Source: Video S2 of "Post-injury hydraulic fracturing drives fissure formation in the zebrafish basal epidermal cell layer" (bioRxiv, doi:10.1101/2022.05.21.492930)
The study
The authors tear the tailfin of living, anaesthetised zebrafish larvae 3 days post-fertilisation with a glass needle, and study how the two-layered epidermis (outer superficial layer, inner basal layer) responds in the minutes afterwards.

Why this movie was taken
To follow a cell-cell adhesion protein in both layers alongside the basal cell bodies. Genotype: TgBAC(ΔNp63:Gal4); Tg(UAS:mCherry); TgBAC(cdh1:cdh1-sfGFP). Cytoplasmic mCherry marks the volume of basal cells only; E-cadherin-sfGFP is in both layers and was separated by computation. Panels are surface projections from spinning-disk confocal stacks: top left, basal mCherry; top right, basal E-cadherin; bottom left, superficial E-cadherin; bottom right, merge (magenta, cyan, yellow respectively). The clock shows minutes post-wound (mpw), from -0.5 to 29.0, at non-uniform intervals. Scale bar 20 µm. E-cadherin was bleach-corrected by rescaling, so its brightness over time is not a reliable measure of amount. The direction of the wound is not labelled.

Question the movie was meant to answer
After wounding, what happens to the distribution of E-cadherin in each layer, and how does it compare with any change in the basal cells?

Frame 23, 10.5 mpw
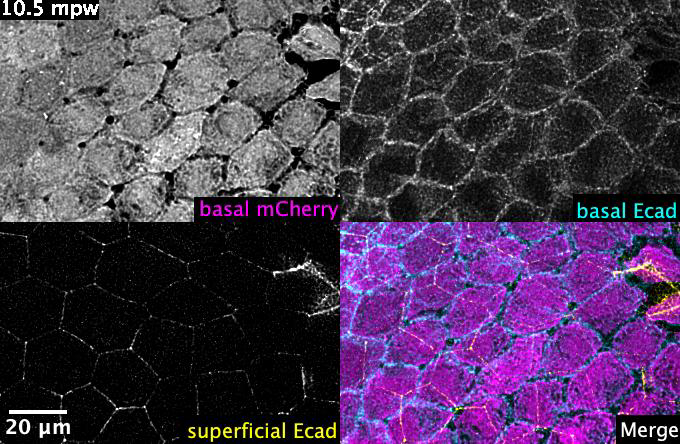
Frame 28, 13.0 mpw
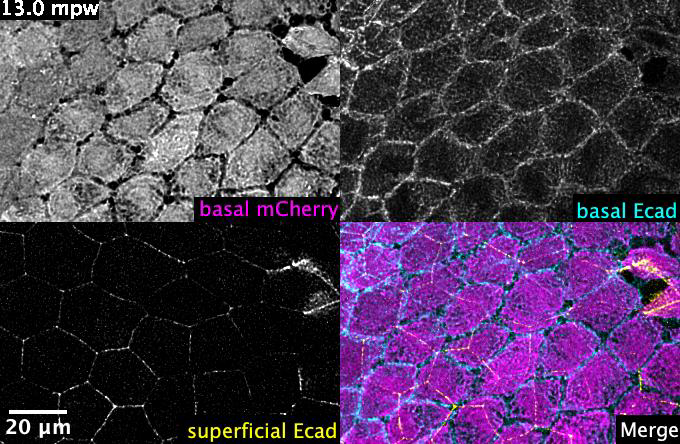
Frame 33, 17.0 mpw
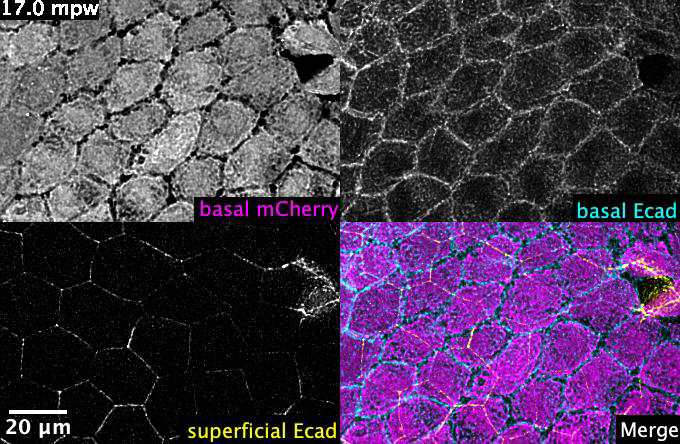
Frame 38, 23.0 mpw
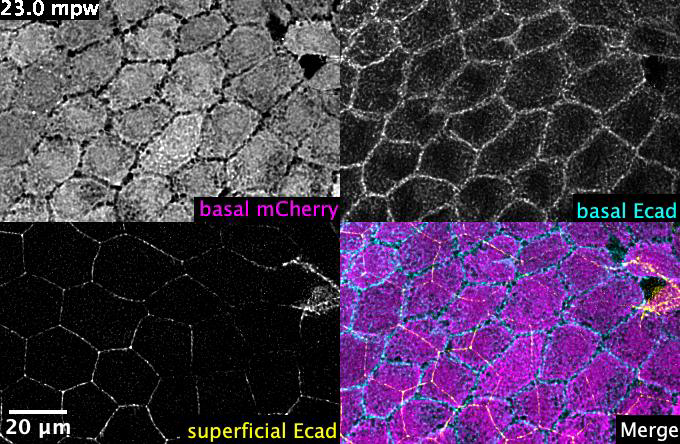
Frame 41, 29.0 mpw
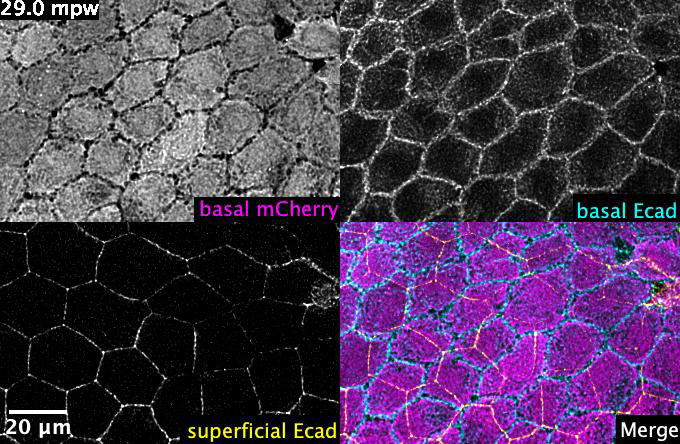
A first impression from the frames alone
Channels become chains of pockets, with E-cadherin puncta kept beside and inside them. Seen: smooth mCherry-free channels turn into beaded rows of small pockets. Basal E-cadherin still traces closed polygons there, as puncta along and within the channels. Inference: neighbours stay pinned at discrete adhesion sites, or by thin tethers, while cytoplasm withdraws or fluid bulges between the pins. The layer could then open reversibly without losing its neighbour map. The bead spacing might report adhesion-cluster spacing or a pressure-tension length scale.

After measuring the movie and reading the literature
Adhesion protein is thinner at skin fluid pockets
In one wounded zebrafish larva, the dark gaps that open between deep skin cells become rows of small pockets, and the adhesion protein E-cadherin is on average weaker at each pocket and stronger between pockets, though this does not prove that the cells are pinned there.

The tests that would prove pinning could not be run: there is no membrane marker, depth-resolved stack or E-cadherin depletion here, and the one test of pre-existing pins did not support them. What follows is position, in one larva.

After the fin is torn, the basal cells part along their borders and the gaps come to look like strings of beads. The first reader saw E-cadherin puncta persisting there and proposed that neighbours stay pinned between fluid pockets. I asked whether E-cadherin is lower at pockets than between them.

It is, on average. On open borders late in the movie, mCherry and E-cadherin vary together in 512 of 614 border-frames and 69 of 72 border clusters. Core E-cadherin dips at 392 of 558 pockets (70%), against 50% of random sites. About 30% of pockets show no dip. The relation grows with border opening and is near zero in the superficial layer and in mismatched borders of the widest class.

A control added at the check weakened two statements. Centring borders on mCherry alone gives a correlation of 0.128 even at frames 3-8, before most fissures. Correcting for sideways trace offset removes that (0.024) but leaves 0.278 in late open borders. And the apparent E-cadherin rise on pocket flanks is just as strong before wounding, so I no longer claim that it moves onto pocket walls.

The pattern fits contacts carrying E-cadherin between fluid pockets. It also largely fits a passive account: two membranes parting around a pocket would dim any membrane protein. Earlier E-cadherin does not predict later bridges, although border matching across opening is poor, and neither channel leads in time. Pockets and puncta share a 3.1 µm median gap, but it is irregular and reveals no length scale. Reversibility and preserved neighbours were not tested.

The source paper supplies most of the picture: it names the 'beads-on-a-string' change, reports retained E-cadherin and shows tethers with desmosome-like plaques. I opened all seven main figures and found no pairing of E-cadherin with individual pockets. The closest physical result I opened is bond displacement around blisters in osmotically shocked vesicles. What remains new is the counted pairing.

Beads or dark border spots appear in 4 of 5 other movies. In S5, dark spots rise from 15 to 131 per 10,000 px in hypotonic medium but only from 24 to about 33 in isotonic medium. My bead-contrast measure in S1, S5 and S6 did not beat neighbouring paths. The next test is a neutral membrane marker beside E-cadherin in unprojected stacks.

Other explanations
Likelihoods overlap; they are not exclusive.
1. Passive geometry (about 50% as sufficient): any membrane protein looks weaker where two membranes part around a pocket, with no active sorting or pinning. For: the effect grows with opening. Against a pure version: E-cadherin summed over ±1.7 µm still falls about 8%, but membrane leaving the projected depth could explain that. Untested without a membrane marker.
2. Trace wander (about 10% for the whole effect): real for part; early baseline 0.128. Against: offset correction leaves 0.278 late and 0.024 early.
3. Bleed-through or shared projection mask (about 10%): off-border slope -0.017 against +0.223. A local mask effect at fissures is not excluded.
4. E-cadherin and pockets at different depths (about 15%): cannot be tested in projections.
5. Pockets are endosomes beside the border (about 10%): large vesicles exist; not separable without an endosome marker in S2. My earlier flank argument against this is withdrawn.
6. Deconvolution grain (about 5%): both channels were deconvolved. Persistence does not help, as off-border texture persists as well.

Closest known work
Nearest is the source preprint 10.1101/2022.05.21.492930 (opened): beads, retained E-cadherin and tethers are all there. Left as new: the count-based pairing of pockets with E-cadherin minima, in one larva.
PMC10656516 (opened, opening section and passages): osmotic shock opens blisters in adhered vesicles; bonds are displaced sideways rather than broken, so blisters lack bond signal. Same pattern; differs in synthetic membranes. It cites Dumortier 2019 on blastocyst microlumens (not opened).
PMC10861091 (opened, passages): Xenopus two-sided 'bubbles' between cell contacts, which increase on C-cadherin loss; no wound or live imaging compared here.
PMC8445475, PMC2845098, PMC5862898 (abstract openings only): microlumen coarsening theory; discontinuous endothelial adherens junctions; E-cadherin-dependent membrane tethers in tumour cells.

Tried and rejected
Regular bead spacing: unsupported (CV 0.44, no side peak). Prefiguring by early E-cadherin: no support. Either channel leading: differences +0.023, +0.004, +0.007, all intervals include 0. Flank rise as E-cadherin on pocket walls: withdrawn, equal before wounding. Uncorrected r=0.297 as purely fissure-driven: lowered, since frames 3-8 give 0.128 before offset correction. Pocket persistence as proof: off-border texture persists equally or more. Bead contrast in S1/S5/S6: not above neighbouring paths. Cytoplasm-normalised contrast table: unstable at frames 26-30, dropped.

